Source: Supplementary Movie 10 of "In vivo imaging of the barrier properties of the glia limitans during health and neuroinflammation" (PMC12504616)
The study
The authors made an Aqp4-mRuby3 knock-in mouse that labels the glia limitans, the astrocyte layer enclosing brain and spinal cord tissue. They crossed it with VE-cadherin-GFP mice to obtain a "CNS border reporter" and image it in living, anaesthetised animals by two-photon microscopy.

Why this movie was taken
It belongs to the CD4 T cell experiments in active EAE, a multiple sclerosis model. Female border reporter mice received naïve GFP+ 2D2 (MOG-specific) CD4 T cells one day before EAE induction; the cervical spinal cord was imaged through a window at peak disease (days 15-22). Red: AQP4-mRuby3, glia limitans. Green: VE-cadherin-GFP at endothelial and leptomeningeal junctions, and also the GFP+ T cells. Blue: second harmonic signal from collagen (dura mater, subarachnoid trabeculae, subpial collagen). After a title card, a frame shows two maximum projections: XY (left) and YZ side view (right). Scale bars 50 µm. A clock is printed (4:13 in the last frame; its units are not stated).

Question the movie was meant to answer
Where are the CD4 T cells relative to the labelled border layers, and what do they do over time?

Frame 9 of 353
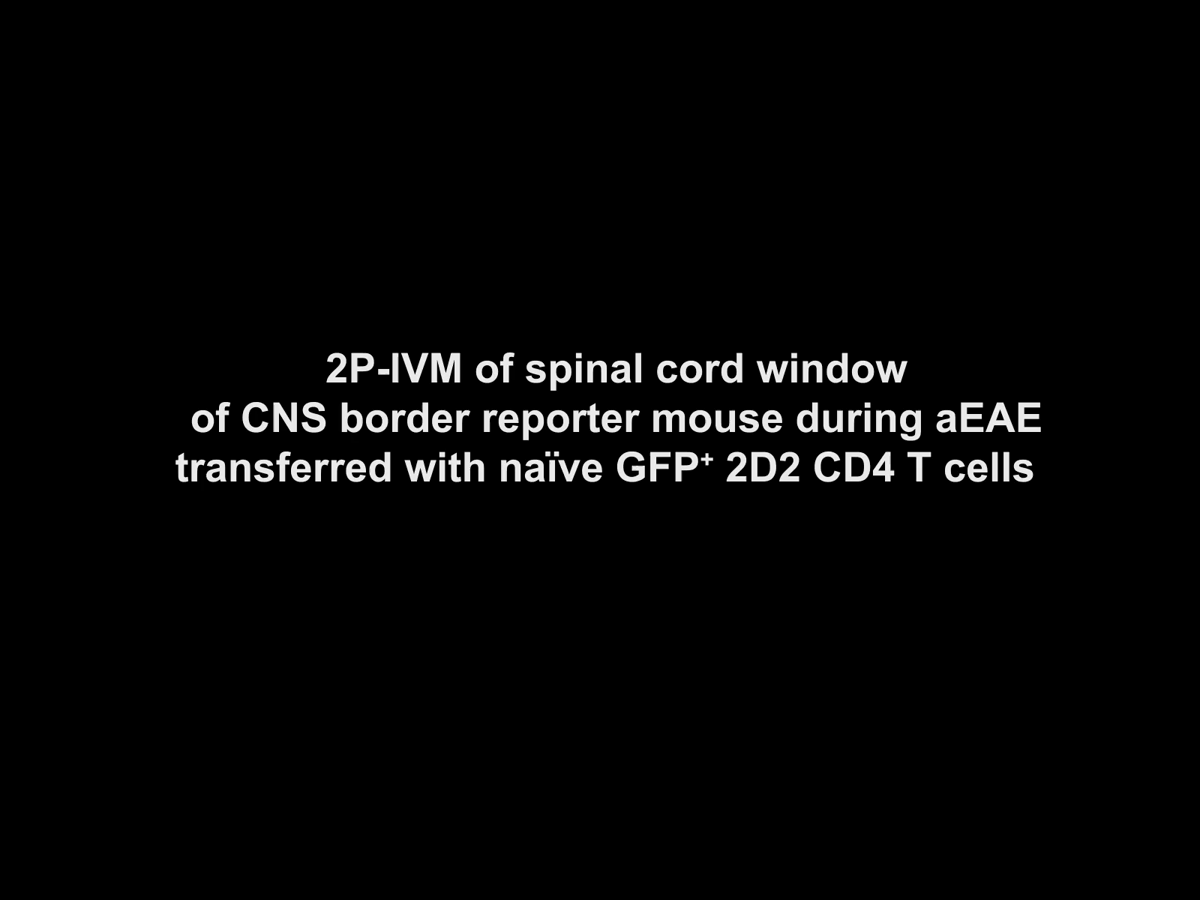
The spinal cord surface is a series of borders that normally keep T cells out of the parenchyma. Beneath the collagen-rich dura and the arachnoid lies the CSF-filled subarachnoid space, crossed by trabeculae and vessels; below it, the pia and subpial collagen cover the glia limitans, the astrocyte endfeet and basement membrane that enclose the cord. AQP4-mRuby3 reports those endfeet, VE-cadherin-GFP reports endothelial and leptomeningeal junctions, and second harmonic signal reports fibrillar collagen.

In EAE, as known from other work, myelin-specific CD4 T cells are primed in lymphoid organs, cross inflamed vessels and are reactivated by antigen-presenting cells in perivascular and leptomeningeal spaces; crossing the glia limitans is a separate, later step. The 2D2 cells recognise MOG peptide and were naïve only at transfer. By peak disease, those that reached the cord are probably activated effectors. The experiment asks which side of the glia limitans they occupy, and whether they patrol, arrest or cross. Because they share GFP with the junctions, cell shape and movement must distinguish them.

This frame is only a title card confirming active EAE and the transfer, so it shows no tissue and the state of the borders and T cells is still unknown.

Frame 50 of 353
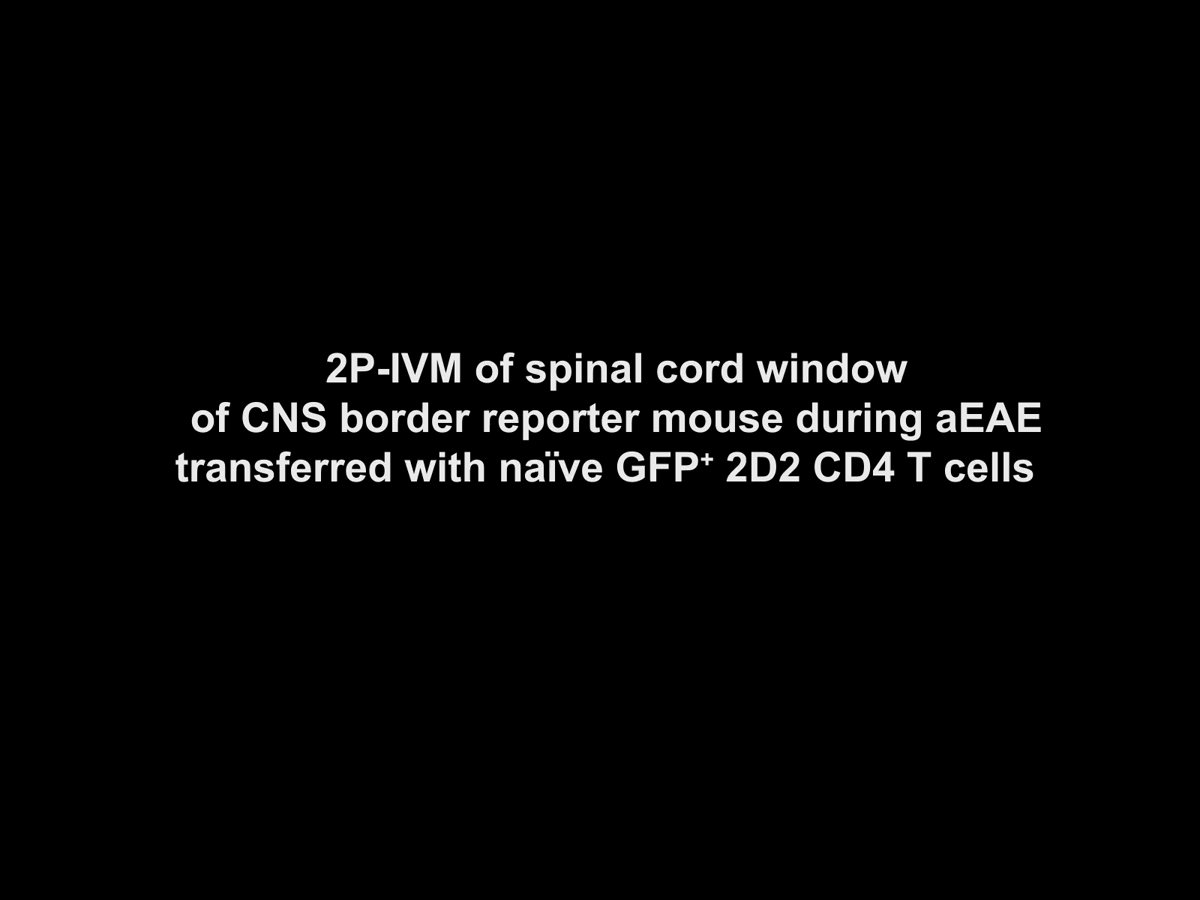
The spinal cord and its T cells are still not in view: the same title card is held throughout, so this interval adds no evidence about where the 2D2 cells sit relative to the glia limitans or whether they move. The lack of change reflects presentation, not T cell arrest or a stable barrier, and no biological time can be assigned to it.

When tissue appears, the side view will be the more telling one, because only depth can separate T cells in the subarachnoid space, above the AQP4-mRuby3 layer, from cells beneath it in the parenchyma. Even then, a maximum projection can lay cells from different planes over one another, so apparent overlap with the endfeet would not by itself show crossing.

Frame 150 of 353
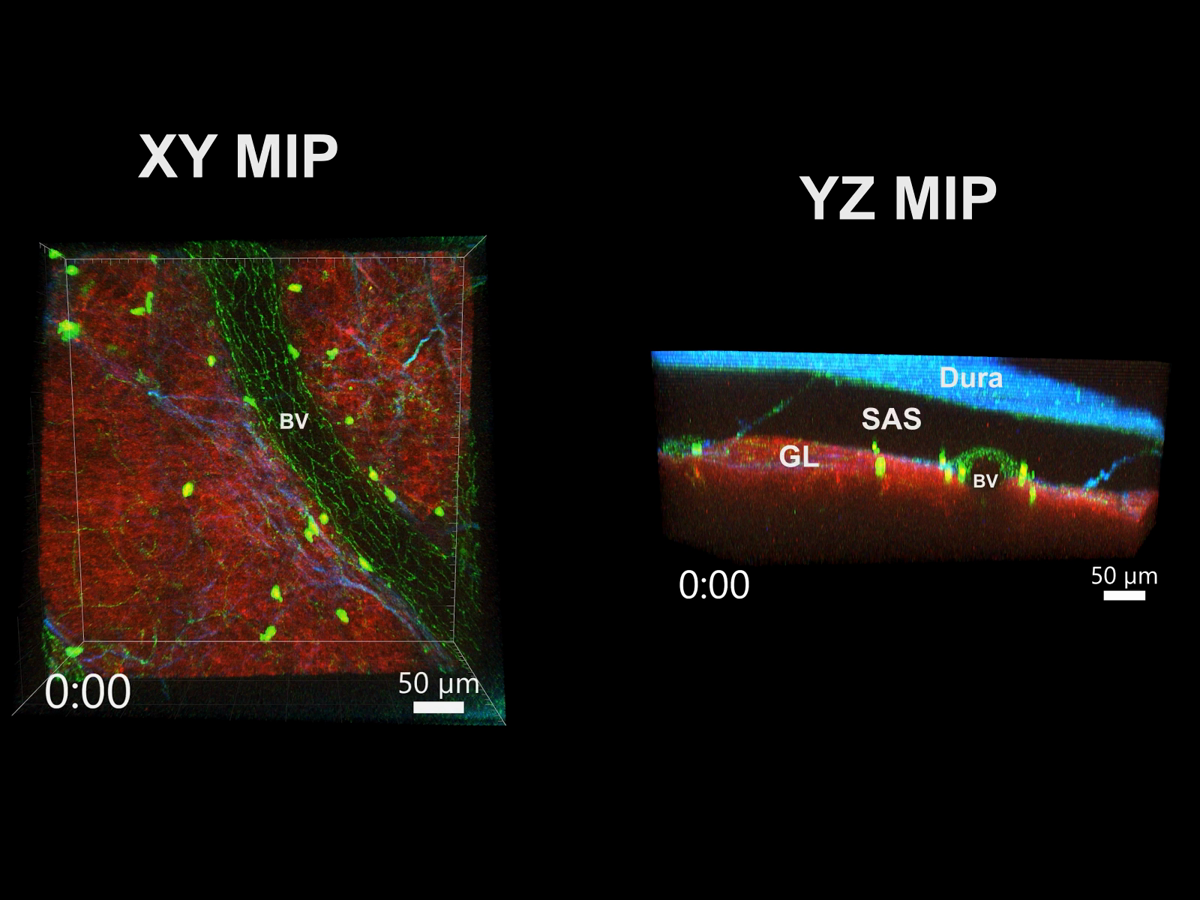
At peak EAE, GFP+ T cells have reached the cord surface and gather at its pial border rather than spreading through the cerebrospinal fluid. About twenty compact, bright bodies, mostly 10-15 µm across and so probably 2D2 cells, lie over the glia limitans, several along the flanks of a large vessel, probably a vein. The side view resolves only about eight, so the depth of the others is unknown. Those seen sit on or straddle the upper edge of the AQP4-mRuby3 layer and the open subarachnoid space is nearly empty, suggesting that they adhere to the leptomeninges and perivascular surface, where antigen-presenting cells could hold them. One body at the vein's flank away from the collagen lies wholly below that edge, reaching about 25 µm down. Axial blur and a sloping cord surface could place it there, so crossing is unproven.

The borders keep their layered organisation: VE-cadherin outlines a continuous network of elongated endothelial cells and a thin, probably arachnoid, sheet under the dura, while collagen trabeculae span the space. Continuous junctions do not prove an intact barrier. The clock reads 0:00, so this is the starting position, with no motility yet.

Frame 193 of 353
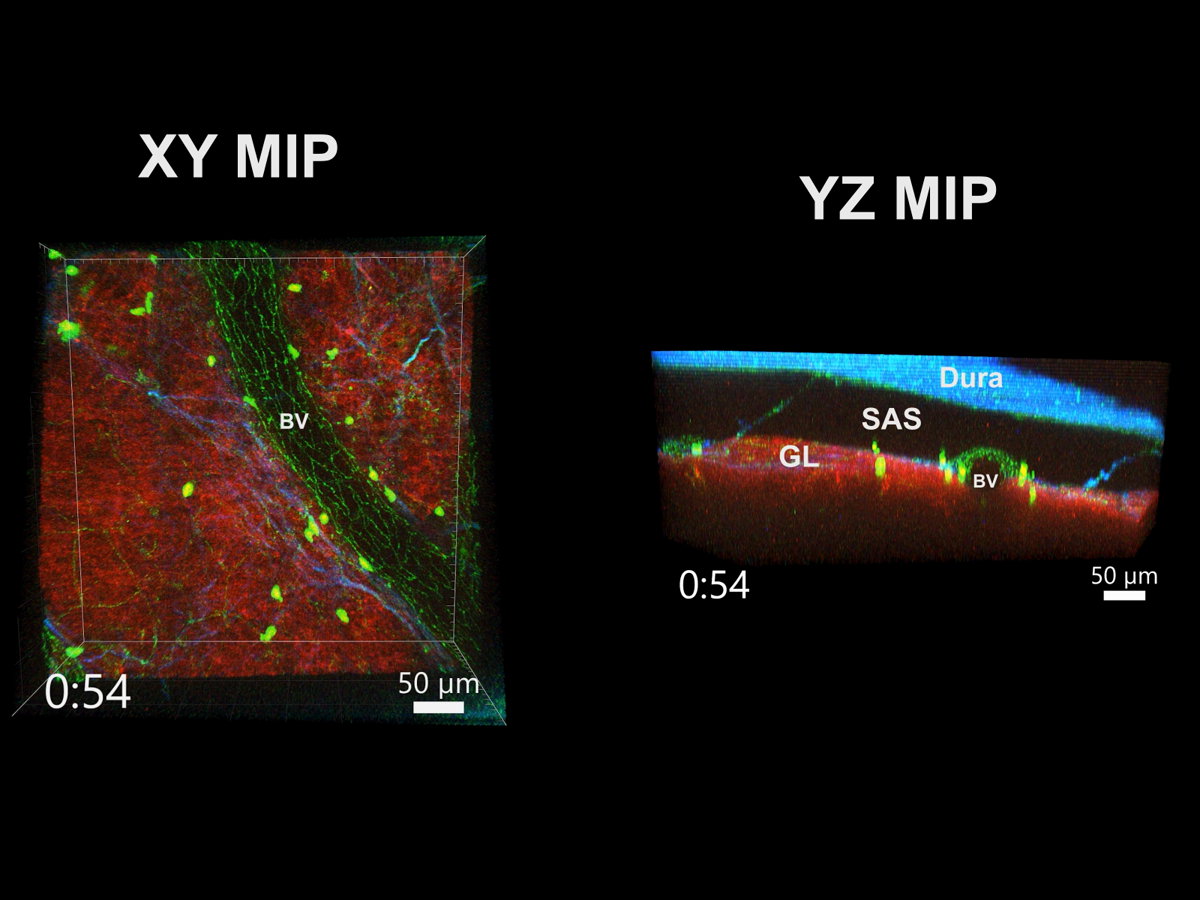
The T cells hold their places at the cord surface: from 0:00 to 0:54 the bodies along the vein's flanks and over the glia limitans keep the same positions and shapes, and from the side none moves up into the subarachnoid space or down through the AQP4-mRuby3 layer. The vessel's VE-cadherin network and the collagen trabeculae are equally unchanged.

If the cells are truly stationary, they are probably adhering by integrins or held by antigen-presenting cells displaying myelin peptide, which would arrest them without blocking later migration. How strong that evidence is depends on the clock. Effector T cells in inflamed meninges are known to crawl at several micrometres per minute, so 54 minutes without displacement would mean firm arrest, whereas 54 seconds could be only a brief pause. Even the fine grain of the signal looks unchanged, so the same recorded volume may simply still be on display; arrest is not yet established.

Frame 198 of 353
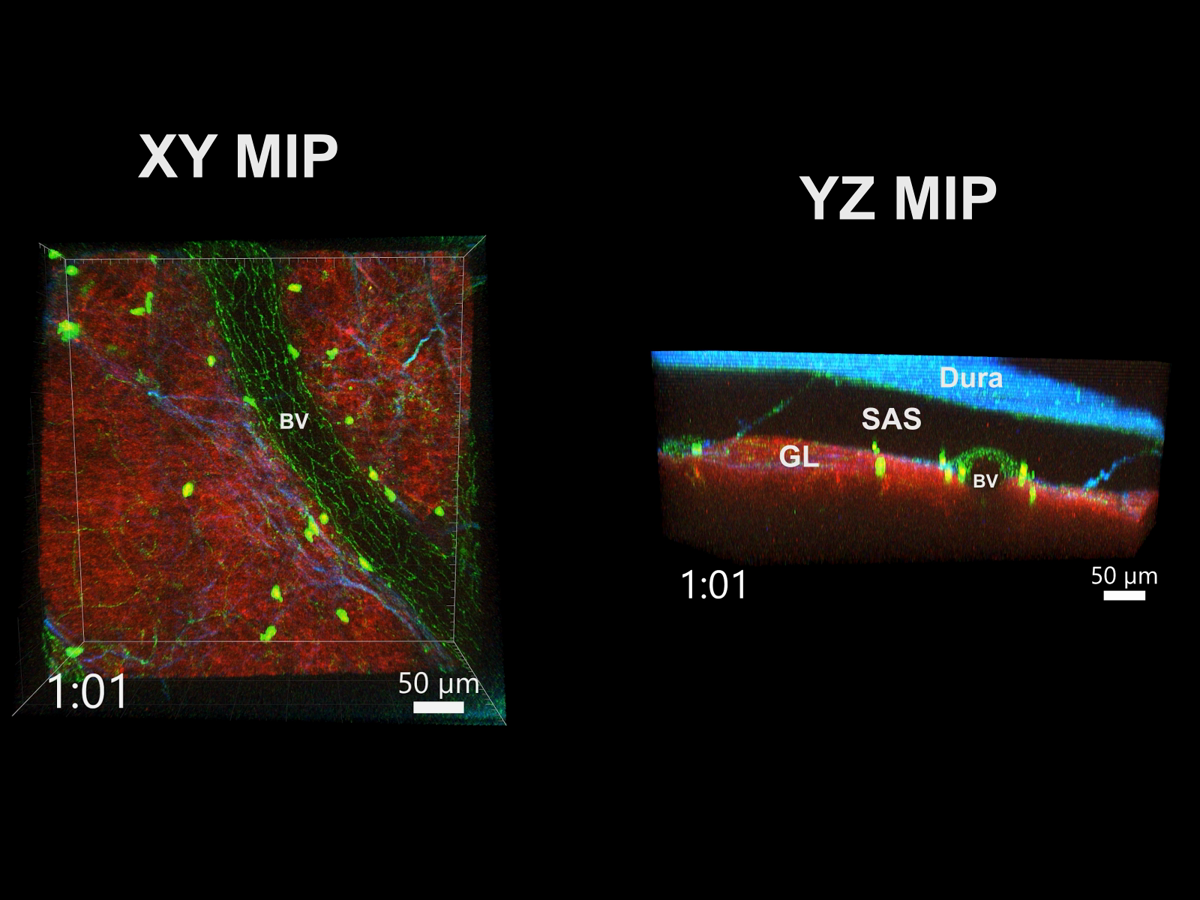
The T cells stay where they were, along the vein's flanks and on the glia limitans, from 0:54 to 1:01. None changes shape, enters the subarachnoid space or moves deeper through the AQP4-mRuby3 layer, and the VE-cadherin junctions stay continuous. As even the fine grain still matches, this probably adds no independent sample of T cell behaviour. The rollover from 0:59 to 1:01 fits either minutes and seconds or hours and minutes, so it does not settle how long the cells have been still.

One static feature matters for reading later entry. Beneath a bright GFP+ body beside a smaller vessel at the edge of the volume, a short streak of AQP4 and GFP signal dips into the cord. It is probably a penetrating vessel sheathed by endfeet, a possible perivascular route inward, although a cell below the border, or signals merely overlapping in projection, could look similar. Nothing moves along it here.

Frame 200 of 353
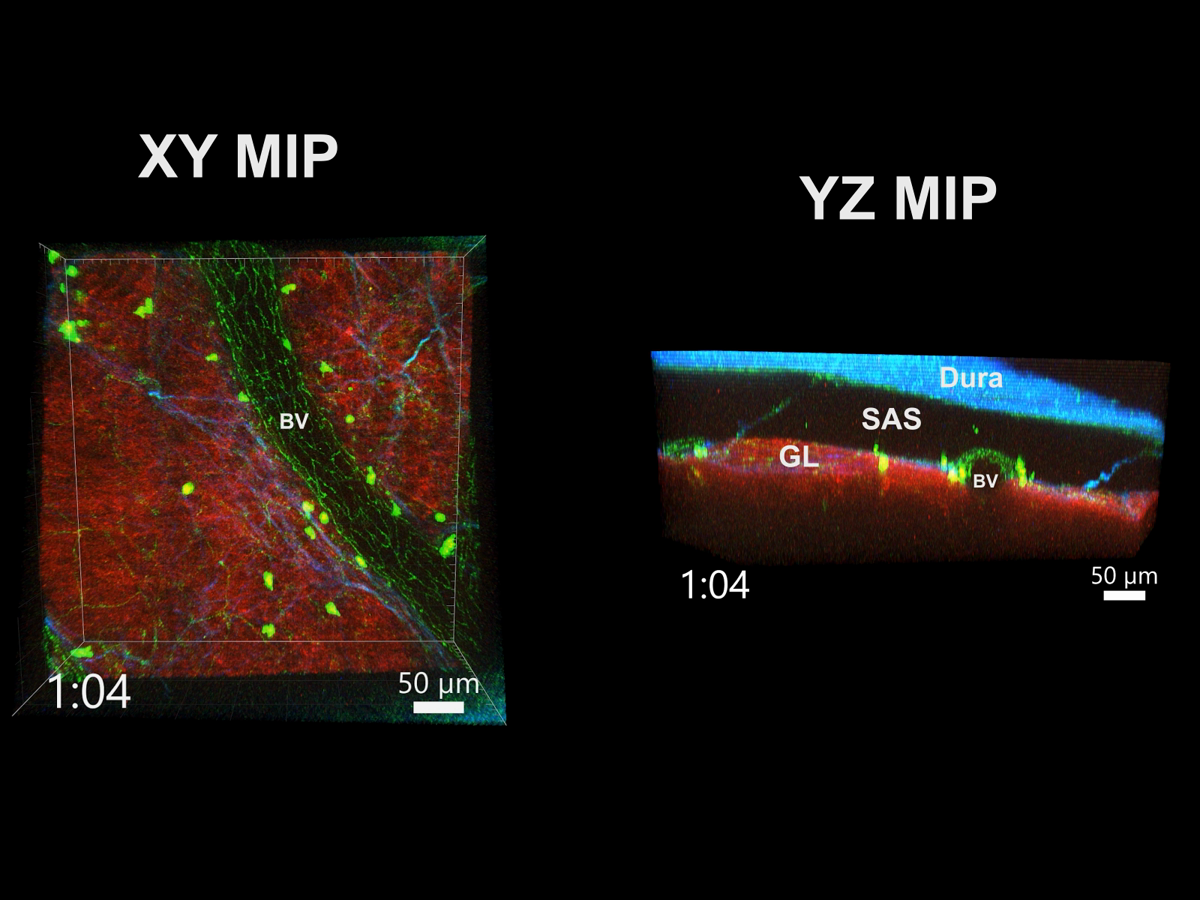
The 2D2 cells are now clearly motile, crawling along the leptomeningeal surface. Around a stable vessel and collagen scaffold, five GFP+ bodies shift by 11-17 µm and change outline: one slides along the vein's flank, another moves from that flank onto the vein, and others creep over the glia limitans, while two that touched on the collagen-rich side separate. Most move about 5 µm or less, perhaps held by antigen-presenting cells, so the population is mixed. A bright body, a cell or small cluster, also appears at the vein's far flank; it could have crawled in from outside the volume or arrived from blood, which these views cannot separate.

From the side, the body that lay below the AQP4-mRuby3 edge at this flank is no longer there, and bodies now stack higher along the vein wall. A cell moving up onto the vein would explain this, though its identity is uncertain. One small GFP+ speck now floats above the vein; no inward crossing is resolved.

The preceding hold began at 0:00, so these steps probably accumulated over about 1:04. Read as minutes, the fastest cells cover about 10-16 µm per minute, which T cells can achieve; read as hours, net movement would be unusually slow.

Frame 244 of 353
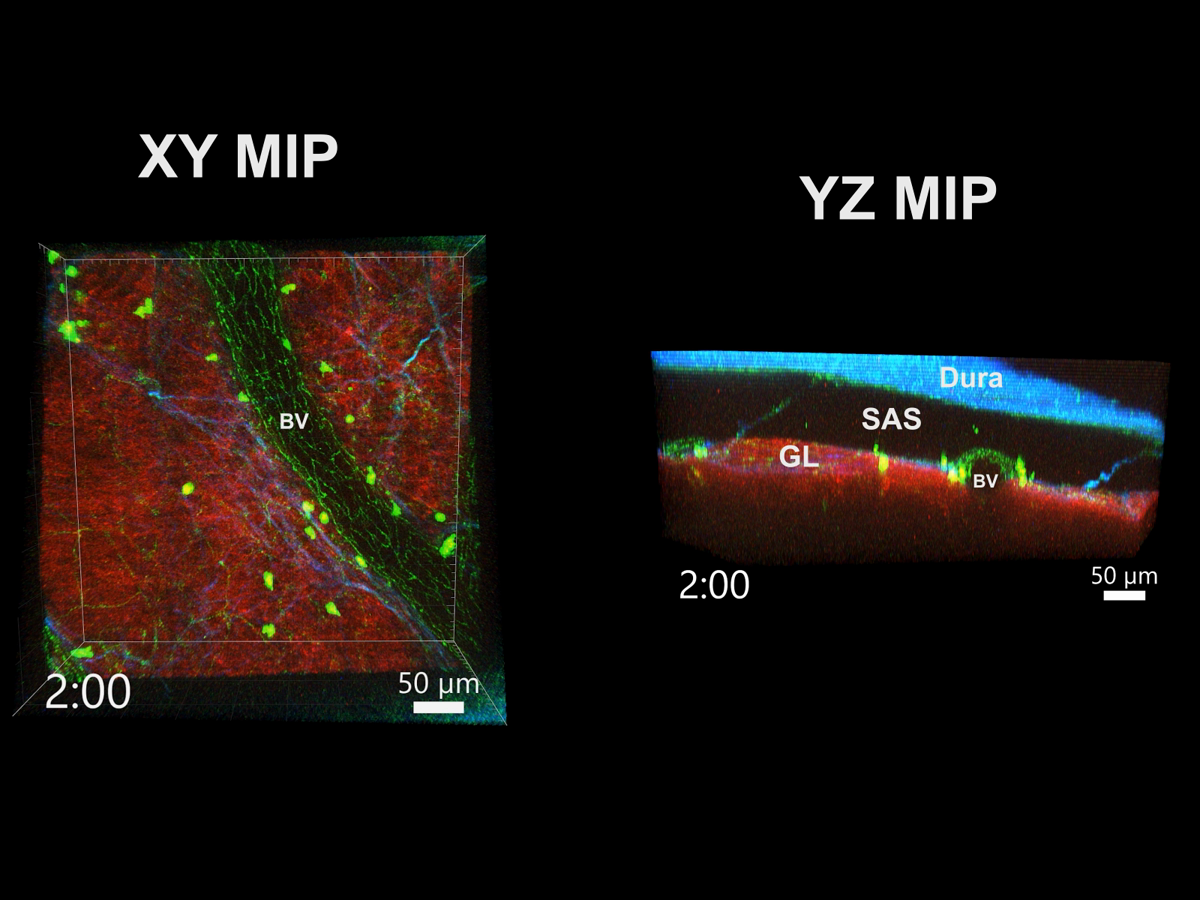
The T cells show no further crawling or crossing between 1:04 and 2:00. Every GFP+ body along the vein and over the glia limitans keeps its place and outline, and the speck above the vein stays put. Free-floating cells would be unlikely to hang still in CSF, and even the signal grain is unchanged, so one recorded volume is being held again, giving no new evidence of arrest or barrier stability.

The size of the last step is more informative. If the clock's large unit is a minute, the typical cell covered about 5 µm per minute and the fastest about 16. Myelin-specific T cells in the spinal subarachnoid space at peak EAE have been measured at means of about 4-6 µm per minute, with some cells stationary [PMC6813462; PMC10151683], so minutes fit well. If it is an hour, net displacement is only about 0.1-0.3 µm per minute, suggesting confinement, perhaps by antigen-presenting cells, although unseen excursions or exchange of one cell for another could look the same.

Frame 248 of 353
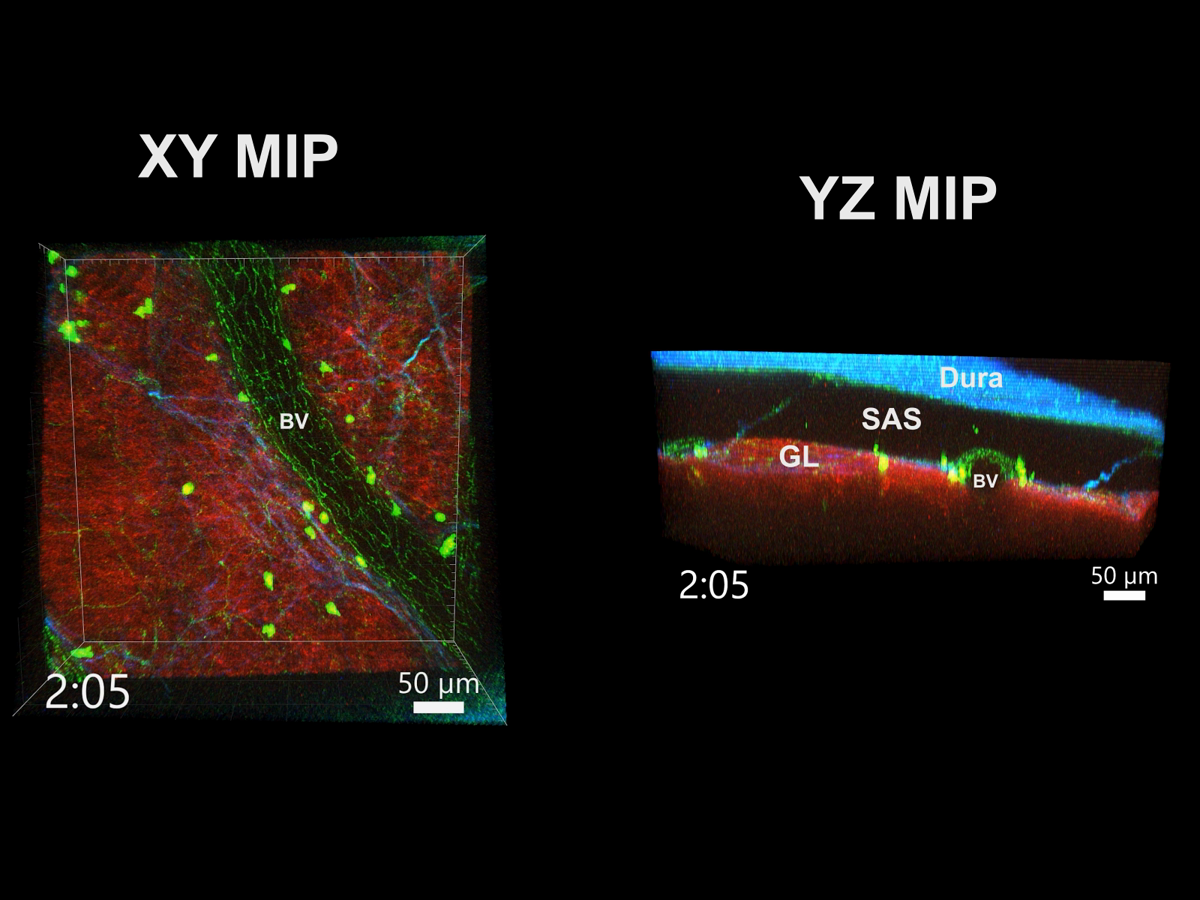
The 2D2 T cells do not visibly move, change shape or cross between 2:00 and 2:05. Each GFP+ body keeps its outline beside the vein and over the glia limitans, and the side view still places most of them at the AQP4-mRuby3 border. The matching signal grain again points to a held volume, so this is no further evidence of arrest.

The held view does show a possible local niche: three rounded cells and a fourth farther along the vein lie beside its collagen-rich flank. T cells in other tissues can crawl along collagen or pause there with antigen-presenting cells, so these fibres may offer a track or a stopping place, although projection could align cells and fibres that lie at different depths. Several cells also carry AQP4-channel signal, but overlap in projection or spillover from bright GFP could produce this without entry into the glia limitans.

